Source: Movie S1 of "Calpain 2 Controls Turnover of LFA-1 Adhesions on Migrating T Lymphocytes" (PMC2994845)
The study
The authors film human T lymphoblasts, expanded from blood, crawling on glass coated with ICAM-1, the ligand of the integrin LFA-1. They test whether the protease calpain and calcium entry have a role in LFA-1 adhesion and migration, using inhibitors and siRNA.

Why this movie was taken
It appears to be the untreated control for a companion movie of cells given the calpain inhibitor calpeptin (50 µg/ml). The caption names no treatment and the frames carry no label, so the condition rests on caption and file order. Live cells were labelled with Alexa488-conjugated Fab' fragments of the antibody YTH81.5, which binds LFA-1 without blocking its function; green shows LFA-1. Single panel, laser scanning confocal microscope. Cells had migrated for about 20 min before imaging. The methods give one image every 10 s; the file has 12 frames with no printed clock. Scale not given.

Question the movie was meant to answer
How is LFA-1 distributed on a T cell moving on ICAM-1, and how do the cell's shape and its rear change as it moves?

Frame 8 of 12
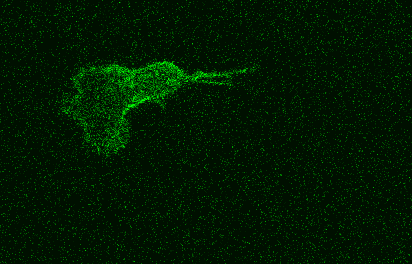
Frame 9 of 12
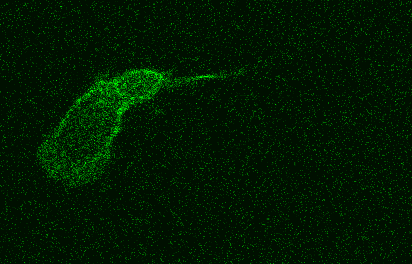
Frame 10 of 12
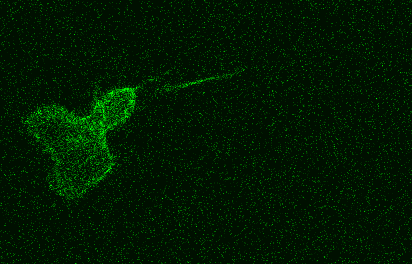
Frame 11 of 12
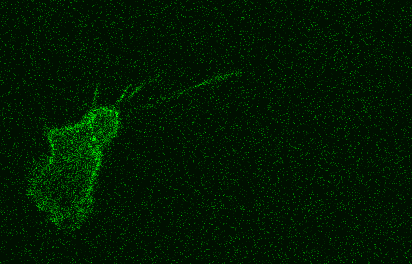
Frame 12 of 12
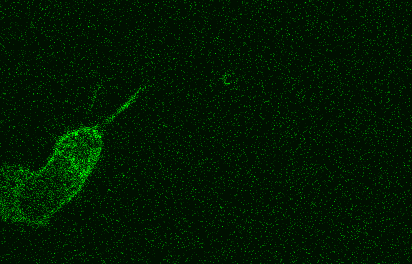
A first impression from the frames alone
The fibre pivots about its far end over ICAM-1, so LFA-1 along its shaft is probably not holding the glass. Seen: from frame 9 to frame 11 the whole visible shaft swings sideways, staying nearly straight and pointing toward the moving uropod, while the far end draws in only a little. Established: a straight pivoting line is what a tether under tension does when held at its ends. Inference: the shaft carries LFA-1 label and crosses ICAM-1-coated glass, yet does not stick along its length. The holding bonds would then be confined to a small spot at or near the tip, and the rest of the LFA-1 is unbound or lifted off the glass. Label alone would therefore be a poor guide to where the rear is held, and the number of fibres need not report the amount of bound integrin.

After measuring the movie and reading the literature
Trailing T-cell fibre swings about a short end
In one crawling T cell, a fibre trailing behind it swung sideways over the coated glass while its last stretch, roughly 3 micrometres long, stayed still, which suggests, but does not prove, that a short end segment rather than the whole fibre held the glass.

A T cell crawling on ICAM-1 trails a thin LFA-1-labelled fibre. The first reader saw the whole fibre swing about its far end and concluded that LFA-1 on the shaft is probably not holding the glass.

What would settle the cause, contact imaging with an active-LFA-1 label and faster frames, does not exist for this movie. What follows is about position, in one fibre of one cell over three frames.

The swing is real, but the reader misplaced the pivot. From frame 9 to 11 the shaft near the cell moved 12 px sideways. Movement fell to about zero near x=226, and the last 14-20 px, roughly 3 µm, stayed still. A pivot at the tip is rejected for this pair of frames, and synthetic fibres pivoting at the tip gave such a result in 0 of 40 trials. For frames 9 to 10 alone a tip pivot is not excluded. In frame 12 the fibre had gone and a ring-like remnant lay at the hinge.

The best reading is a tensed tether held by a short distal segment. That the still part is bound, and bound by LFA-1, is inferred. The swept shaft cannot have been firmly held throughout the swing, but weak bonds that re-form within 10 s remain possible.

The label supports the reader's caution only in part. Summed across the fibre, the swept part was 2.4, 1.8 and 1.3 times the still part in frames 9, 10 and 11, the last not significant. LFA-1 label alone therefore does not mark the still part; it does not follow that LFA-1 on the shaft is unbound.

It did not repeat. Two other fibres in the same movie showed no such swing, so 1 of 3 checked did. In the calpeptin movie one straight fibre moved almost parallel to itself, with no still end, and a curved bundle beside it hardly moved. That is 0 of 1 other movies.

The paper shows this fibre in Fig 2B before the swing and reports no pivot or anchored length in its text or five figures. Its high-affinity LFA-1 along trails is from calpain-inhibited cells. The nearest known case is the rolling neutrophil, whose load-bearing tethers have anchors that appear as short lines. T-cell rears on ICAM-1 are also known to be poorly adhesive. What is left as new is one example of that geometry on a crawling T cell with LFA-1 label on the moving part: a modest finding.

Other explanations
1. Point anchor at the tip, as first written: about 12%. For: the tip moves little, and 9 to 10 alone allows it. Against: 9 to 11 excludes x>=241, and the tip-pivot control gave 0 of 40 at or below 228.
2. Different fibres in successive frames: about 10%. For: 10 s gaps, a two-strand tail in frames 7-8, new strands in 10-11. Against: distal track overlaps in frames 8-11, smooth rotation.
3. Stage drift or focus: about 3%. Drift would move the distal segment too.
4. Remainder, about 5%: something not considered.
Not exclusive of the main reading: the shaft binds weakly and rebinds or peels between frames (about 35% as an added component). Hinge estimates for 9 to 10 (229) and 10 to 11 (222) have overlapping intervals, so peeling cannot be measured.

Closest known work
Nearest: PMC4928115 (passages opened): neutrophils rolling on P-selectin have load-bearing tethers 2-30 µm long whose anchor points appear as short lines, and it says the cell pivots when an off-centre tether takes the load. Same: short linear anchor, free shaft. Left as new: a similar geometry on one crawling T-cell fibre on ICAM-1 with LFA-1 label visible on the part that moves.
PMC8230032 (passages opened): review; tethers have an anchor point, break there or along their length, and left pieces round up over hours. Differs: rolling under flow.
PMC8058417 (passages opened): effector T cells on ICAM-1 have less adhesive rears, uropods often detached, and molecular and functional integrin maps disagree. Differs: whole-cell scale.
PMC10920918 (passages opened): retraction fibres carry alphaVbeta5 and are described as integrin-anchored. Differs: slow cells; no sweep in the passages read.
PMC3428288 (passages opened): 'tethers' are T cells moving round a fixed contact; no fibre anchorage in the passages read.

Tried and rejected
Pivot at the tip: rejected for 9 to 11, not for 9 to 10. Single-frame kink: too weak alone. Hinge repeat in S2: not found. Similar swing in two neighbouring fibres of S1: not found. Peak-height brightness ratio of 2-4: withdrawn after summing across the fibre. Hinge peeling: unresolved. Row-length repair of S2 frames 11-18: incomplete. A check gave no output, rerun as 25; a check failed, rerun as 36; block shifts in a check are ambiguous along the fibre axis and were not used, and some a check rows for frame 10 lie on the cell body and were not used.

